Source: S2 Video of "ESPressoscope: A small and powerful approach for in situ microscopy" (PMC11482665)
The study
The authors build low-cost microscopes around an ESP32 microcontroller board with an integrated camera and try them in several settings, including incubators and open water.

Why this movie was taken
It is a preliminary field test of the "Anglerfish", a submersible version, placed in the Leutra, a small river in Jena, Germany. The camera board, a motorised focus stage and a 10x 0.25 NA objective sit in a watertight plastic lunchbox, focused through it onto the water-facing surface of a mounted glass slide. The sample is whatever natural material is in the stream; no species was chosen, and no stain or fluorescent marker is described. Images are transmitted light, shown in grey in a single panel; software autofocus was used and uneven illumination was corrected afterwards by flat-field correction. The text gives a 24-hour recording but the caption says multi-day; the frame interval for this run is not stated, and the frames shown have no clock or scale bar. Many file frames are repeats.

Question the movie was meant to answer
What, if anything, changes on or near the submerged glass surface over the recording, and when?

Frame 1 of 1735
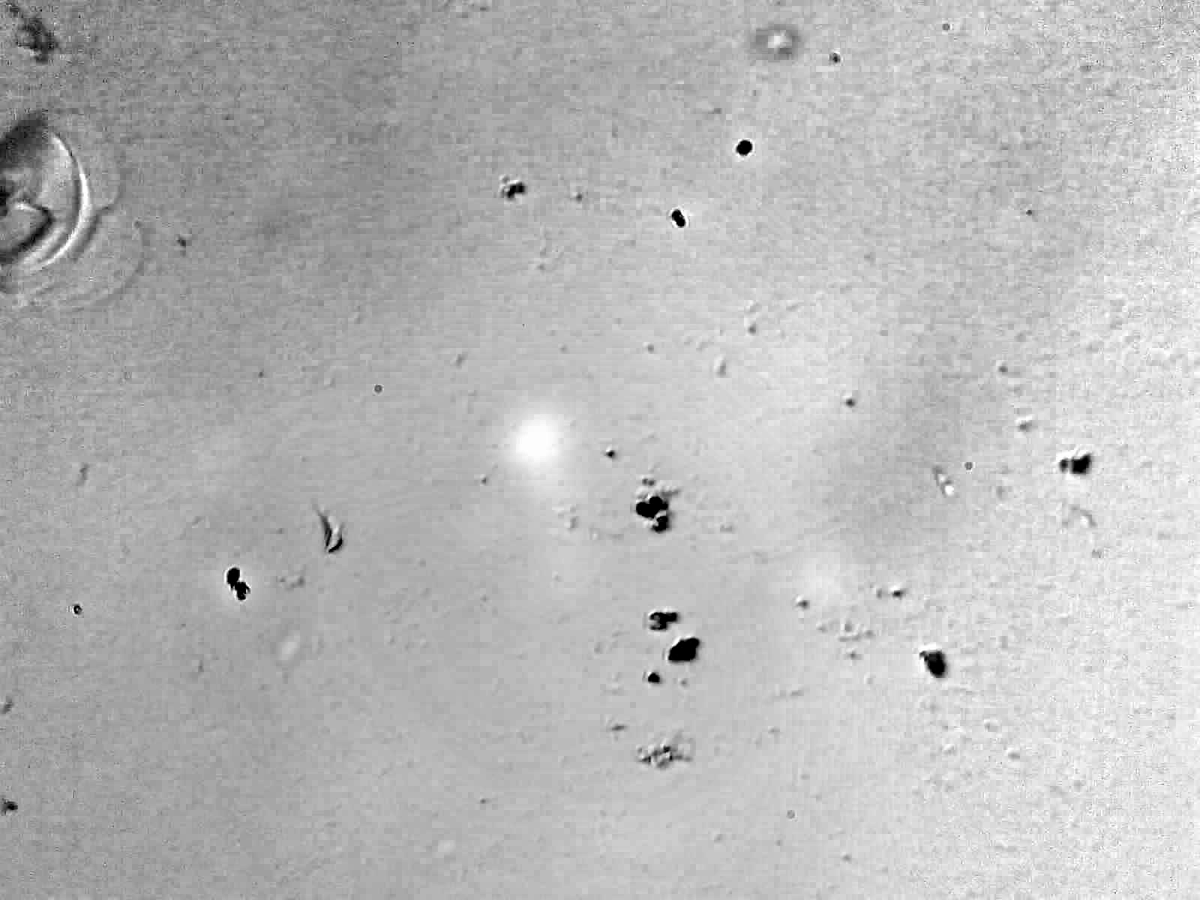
The system is the stream's surface-dwelling community and the bare glass it can colonise. In other streams, dissolved organic molecules coat a fresh surface within minutes to hours, bacteria then attach and secrete a sticky polymer matrix, and diatoms and other algae settle over days; ciliates, rotifers and small larvae come to graze. Current drives this by delivering cells, silt and nutrients, yet its shear also strips away whatever is weakly held. The recording asks which of these processes, if any, becomes visible on this slide: settling, growth, grazing or detachment.

For now the glass is sparsely occupied, with scattered grains and small clumps separated by wide empty areas and no continuous film. The opaque, compact grains are probably mineral silt or detritus, and the fainter refractile specks could be fine particles or small cells; without stain, contrast comes only from absorption and refraction, so neither can be called living. The thin, pointed flake is similarly ambiguous. The large rounded body with curved rims at one edge could be a trapped bubble, a droplet or part of an organism. Bacteria lie near or below this objective's resolution, so an early bacterial layer could already exist unseen. Motion or growth in later frames would be the first evidence of life.

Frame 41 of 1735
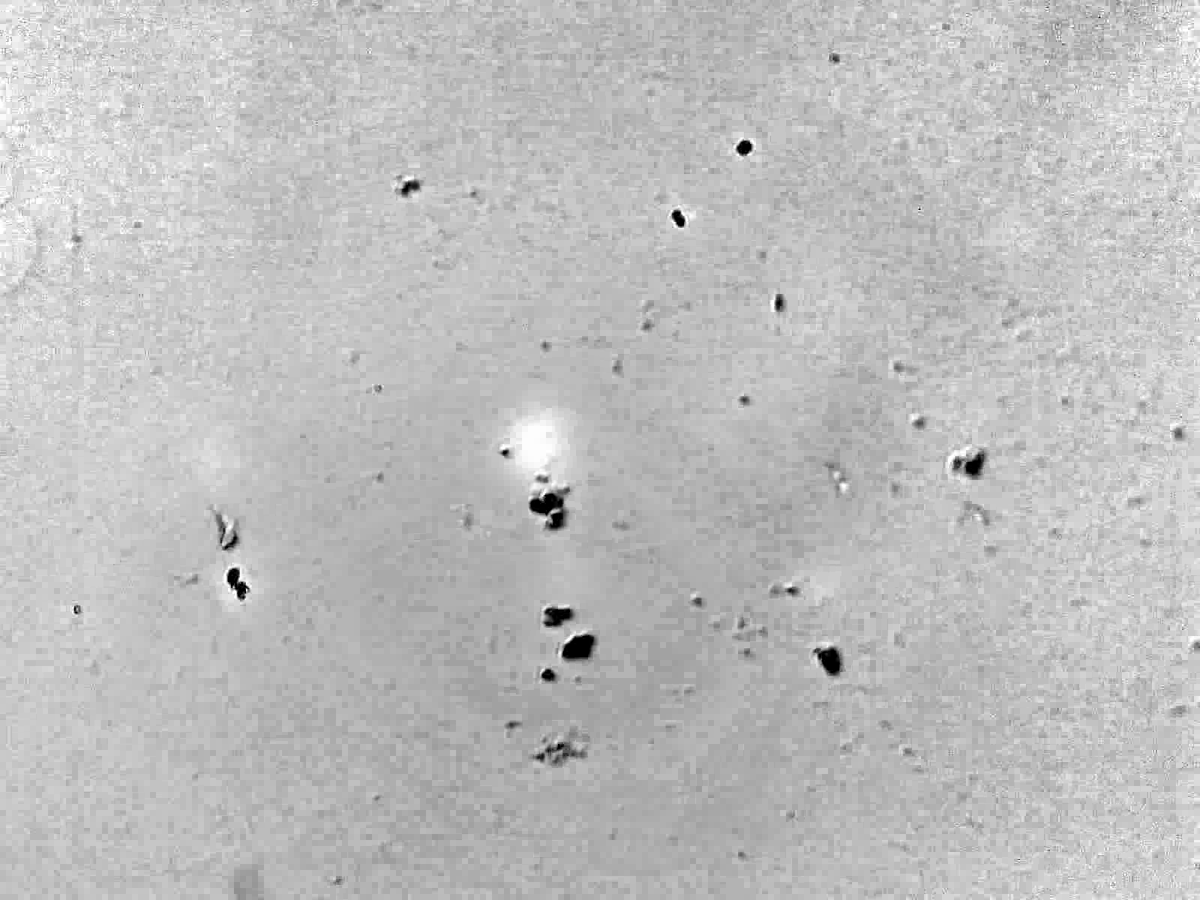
The community on the glass shows no clear growth, grazing or detachment yet. The flake, the granular clumps and the curved rims of the large body all slide together, quickly at first, then turn back toward the upper edge and slow down, while keeping their spacing. The slide and its deposits are therefore probably shifting relative to the optics, perhaps as the mount settles or the current pushes on it. Independent crawling or gliding would break up this pattern, so the flake shows no motility, and the large body has been carried out of view rather than visibly detaching.

Several dark grains stay put while the rest move past them, including the one the flake crosses. This corrects my first note: these are probably dirt in the optical path, not colonists.

The field darkens deeply for a moment just before the end, and the deposits come through it in place. One candidate arrival follows: a compact dark particle in formerly empty glass above and right of the central clumps, absent before the darkening. It could be settling silt, a cell or something passing; staying with the deposits would support attachment.

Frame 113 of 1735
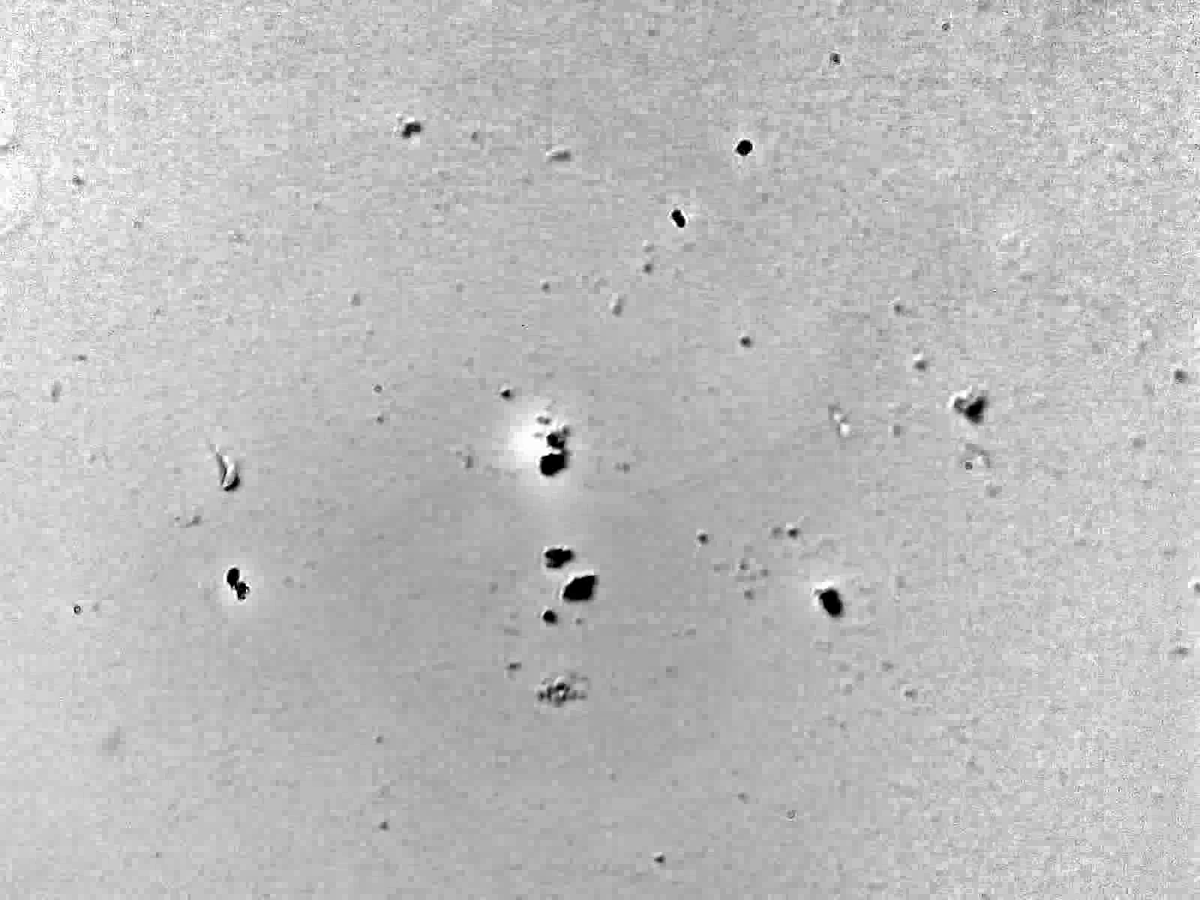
The slide is now trading loosely held particles with the stream, and one small body travels over it by itself, but no growth or continuous film shows. The attached deposits keep sliding together and slow down, which fits a settling mount rather than crawling.

Against that shared drift, the candidate arrival from my last note travels with the deposits for a while, fainter, and is then gone, so its attachment was brief. A compact dark body near the upper edge does more than pass by. It comes in at the edge, advances in steps of about one to two of its own lengths over several views, curves back toward the edge and leaves. The deposits shift far less meanwhile, so it moved independently, as a crawling protist or a grain rolled by an eddy could.

Two particles have lasted so far: an elongated refractile body near the top, and a small rod-like one near the left edge, both drifting with the deposits. The first could be a diatom or a mineral flake; only division or gliding would identify it as alive.

Early on, the central clump loses its side lobe while its lower lobe enlarges, then holds that shape. A grain probably rolled under shear to a firmer seat, though a nudge from an unseen organism is possible.

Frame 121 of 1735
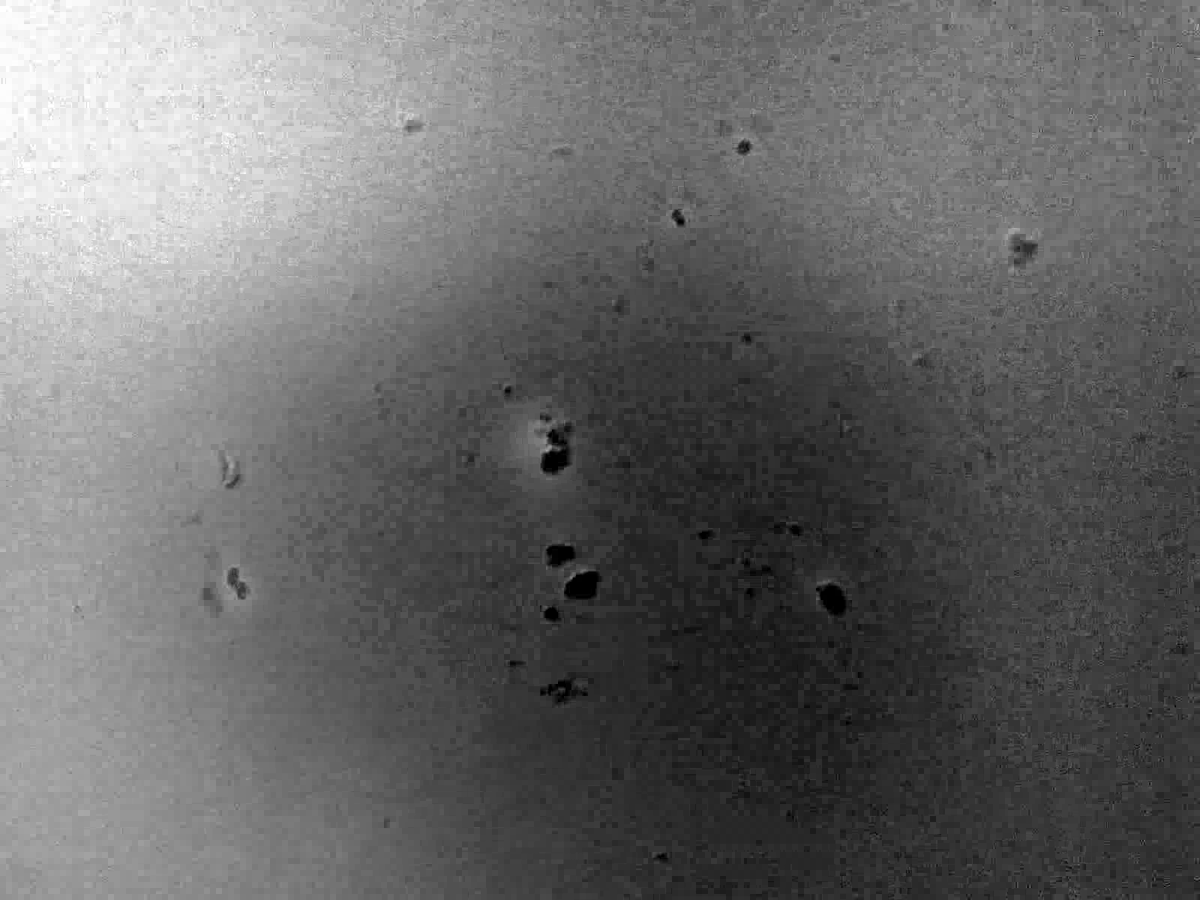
The loosely held material on the slide is being reworked again, and this time one clump seems to have changed position by itself. The granular clump to the right of the centre holds its place as the light falls. Then, late in the interval, its old site is empty and a similar clump sits well above it, while the flake and central deposits barely shift, so mount drift cannot explain it. Probably current broke a weak attachment and the clump caught on the glass again, though a separate arrival could have replaced it. Crawling, or a tug from a grazer, is possible, but no intermediate positions or appendages show.

The dimmer, uneven field probably reflects changed lighting, such as daylight or shading, rather than a growing film. Because contrast falls everywhere, the loss of faint specks, including the small rod near the left edge, is not evidence of detachment. The elongated body near the top remains, faintly, with no sign of division or gliding.

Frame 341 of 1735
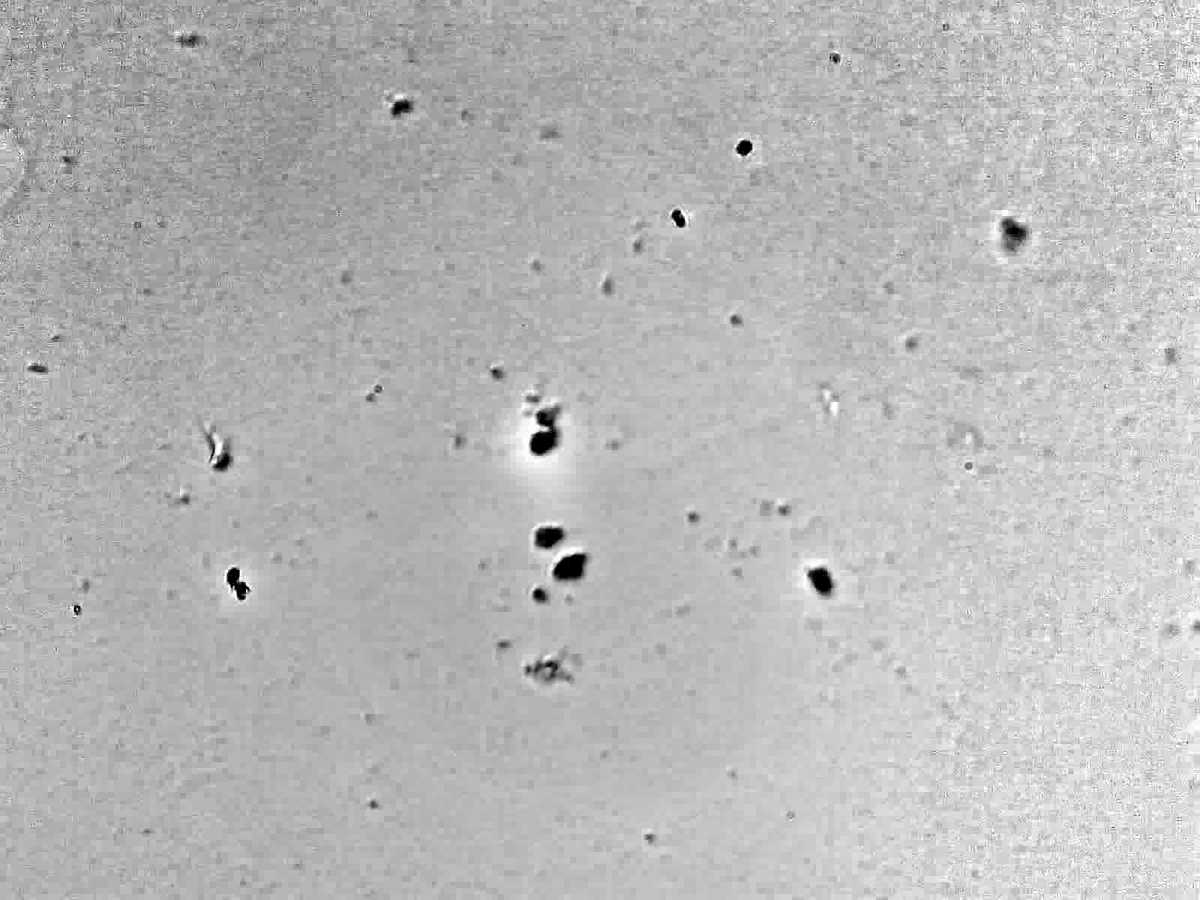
The surface community stays sparse and mostly firmly held, but it gains one lasting deposit and one small particle turns where it sits. A compact dark particle appears near the upper left corner as the light begins to recover, on glass that was empty before the dimming. It then keeps its place in the shared drift to the end of the interval, so it has probably attached: this is settling that lasts.

The rod near the left edge is visible again, probably the same rod as before. It lies obliquely through the middle of the interval, then is nearly horizontal in the last two views, with its centre barely moved while its neighbours keep their orientation. A rod anchored near one end and swung by a change in current would pivot like this. A motile diatom or bacterial filament could too, but one turn without travel is not evidence of life.

The relocated clump at the upper right now moves with the central deposits, supporting its reattachment. The dark patch cleared, leaving the main deposits in place, which argues against a growing film. The flake's dark, rounded lower end may be a grain caught on it, or may simply stand out in better contrast. No deposit clearly enlarges or divides.

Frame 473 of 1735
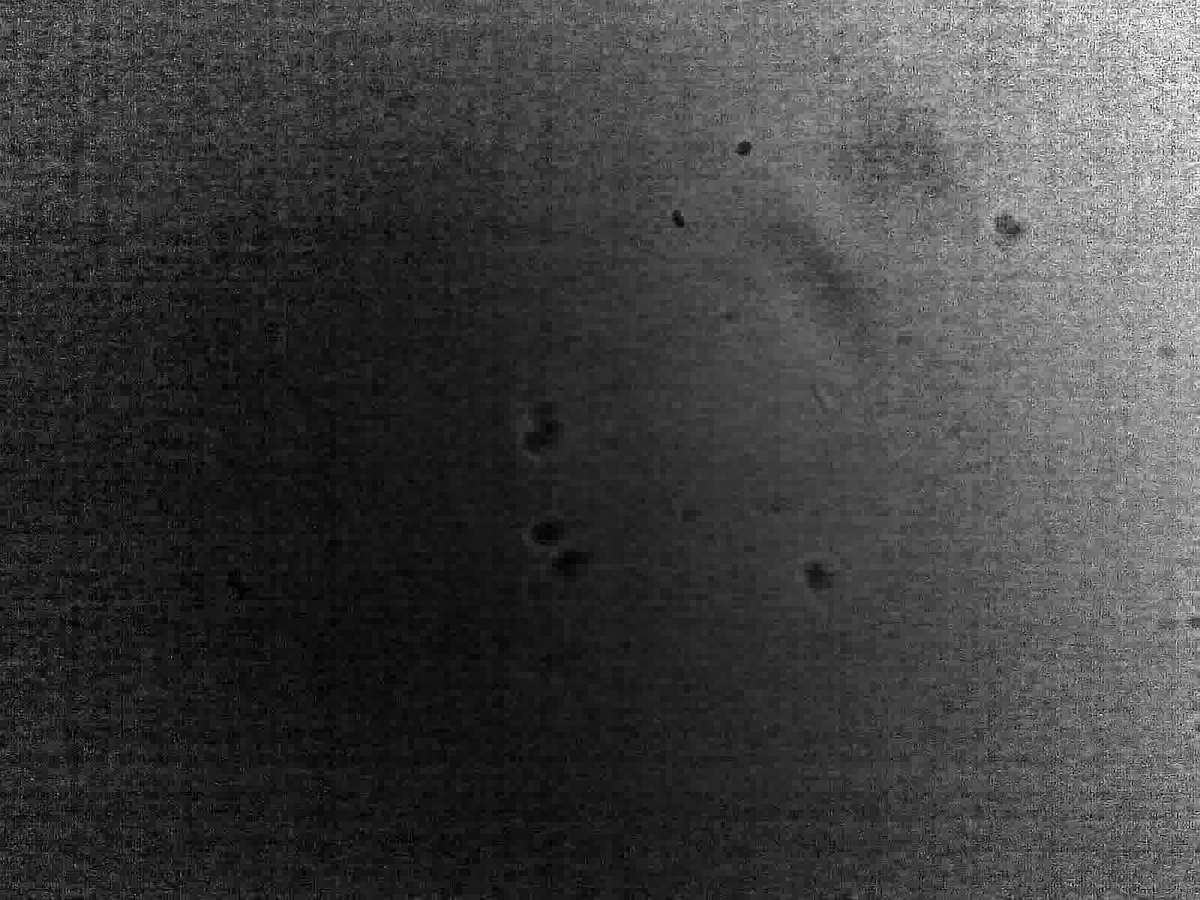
The attached community holds almost still for most of this interval, then something in the water or the light path shades it. Until the final view, the central deposits, flake, upper-right clump and the new deposit near the upper left corner keep their shapes and spacing with only slight shared drift, so there is still no visible growth or grazing. The rod near the left edge seems to tip back to an oblique angle, which fits a loosely tethered particle swinging in the current better than directed gliding. A compact dark body near the upper right corner moves from the right edge obliquely up to the upper edge over about three consecutive views, then leaves; a similar one shows there once, later. These passed over the glass, carried or crawling, without attaching.

In the last view the light falls steeply and unevenly, and a blurred elongated shadow and a broader patch lie near the upper-right clump. They are probably out of focus, perhaps drifting plant debris or an animal, though no limbs or movement identify one. Dusk or turbid water could add to the dimming. The largest deposits remain attached; the loss of the flake and fine specks from view may be only lost contrast.

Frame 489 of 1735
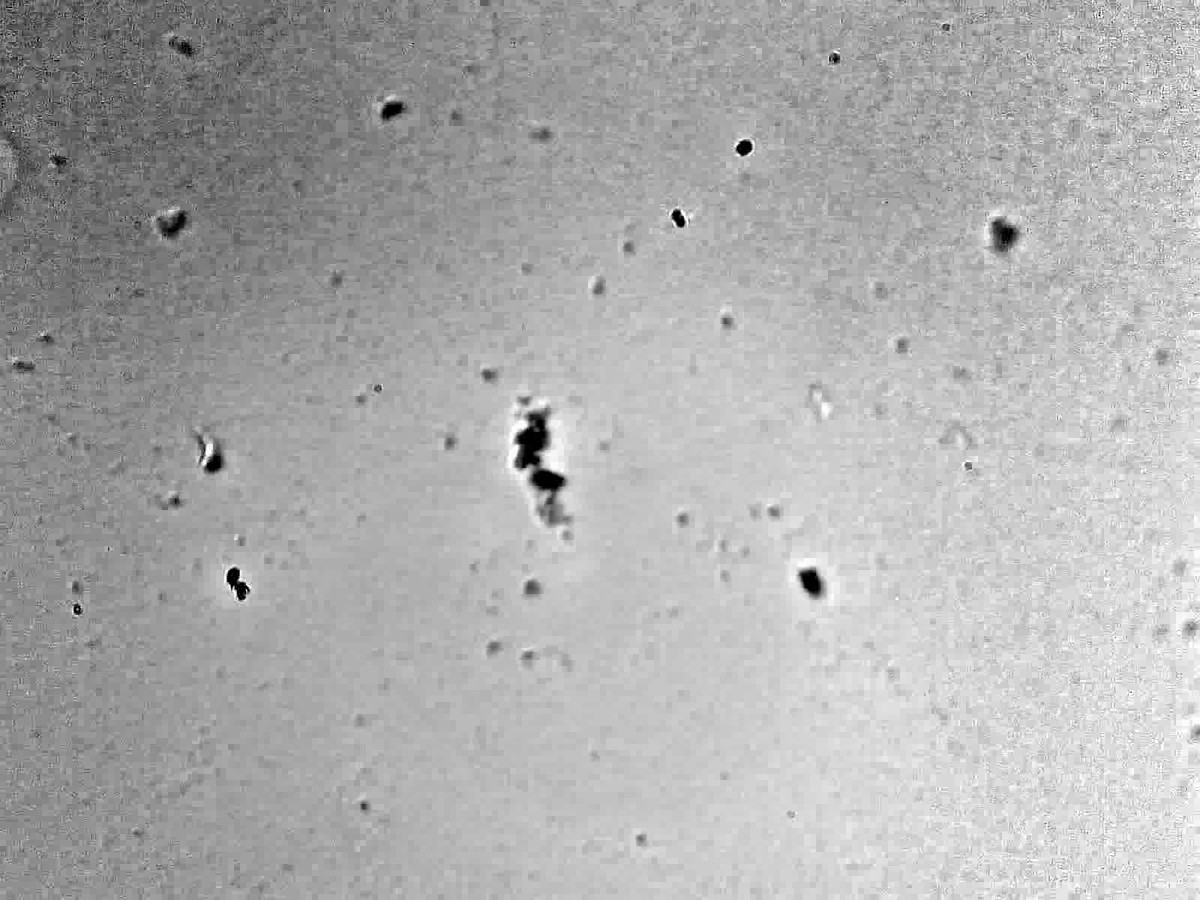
The central deposits are abruptly rearranged, the strongest disturbance of the slide so far. For most of the interval everything stays put, and the flake and fine specks return with the light, so their earlier loss was only contrast. A broad, unfocused shadow then darkens one side while the deposits still hold their places. By the final view, the two dark clumps below the upper central deposit and the pale granular clump beneath them have left their sites, and the upper deposit has become a longer aggregate with a pale granular tail. A new clump also sits on formerly empty glass above the flake.

The lower material probably slid up and caught on the upper deposit, faster than growth could enlarge it. The small grain between the vacated sites stays, so the force was local or these pieces were weakly held. Drifting debris, a current surge or a brushing animal could do this; mucus or a filament might have linked the pieces, but none is visible. The earlier relocation also followed dimming and ran the same way, hinting at a shared cause.

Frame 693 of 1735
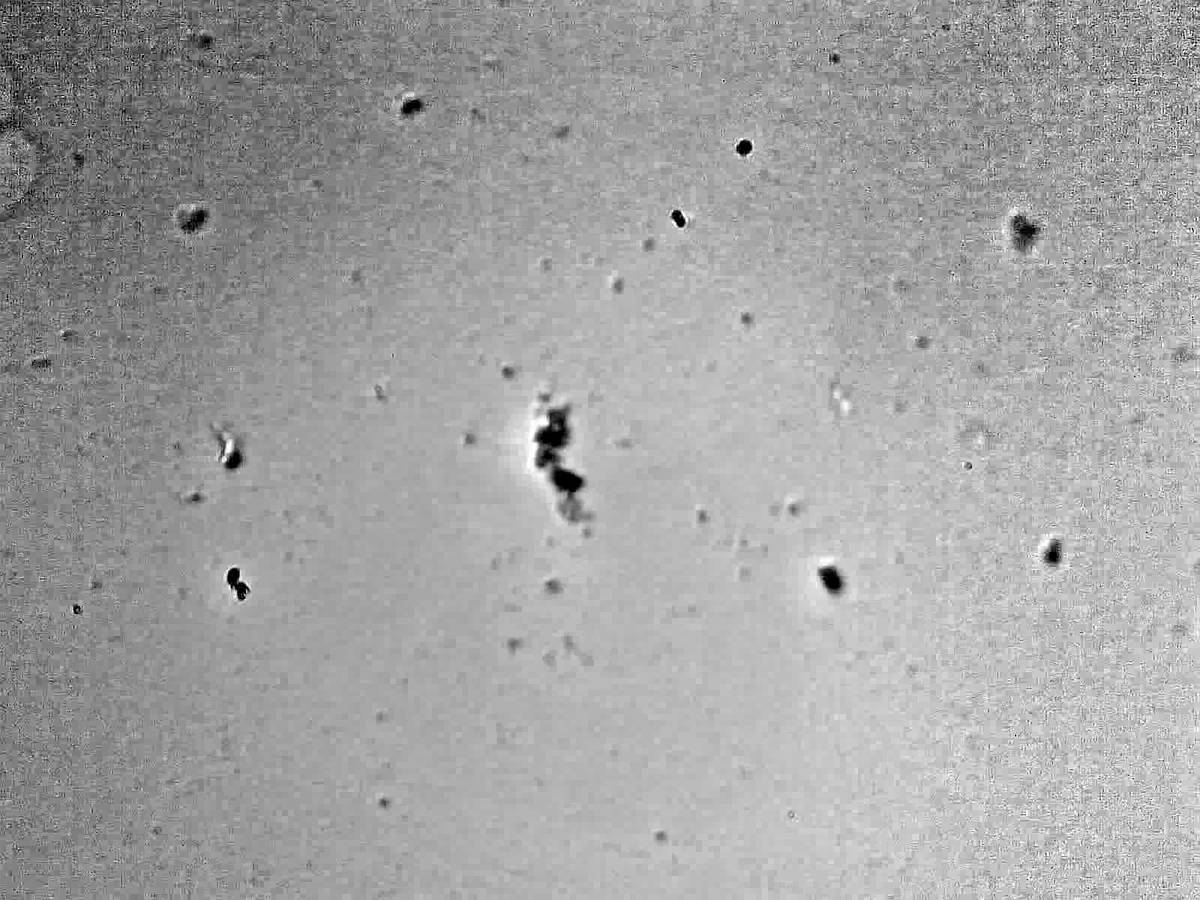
The rebuilt aggregate is holding on the glass, so the loosened material seems to have reattached, while free bodies now cross the surface around it. The aggregate, its pale tail, the flake and the clump above the flake keep their spacing through a slow shared drift. The flake's dark end travels with it, supporting an attached grain or a part of the flake over a contrast effect. Nothing clearly grows or divides.

A compact dark body enters at the upper edge, comes down past the upper-right clump, turns back up and leaves at the right edge, in steps of about its own length over a dozen consecutive views, while the clump stays put. Near the end a body of the same size comes in from the right edge and advances beyond the large grain. Such turning paths fit crawling protists or small grazers, although eddies could roll grains.

A much larger, translucent body with a curved outline and a granular interior shows above the flake, then at the left edge, and is gone. Its internal structure makes it the best candidate for an organism so far, perhaps a large ciliate or small crustacean; whether it swam or was carried is unclear.

A thin-rimmed round body enters at the left edge with the drift, perhaps a bubble or the body seen at the start. The fixed ring and speck left of the aggregate overlap only because the drift carried the speck there.

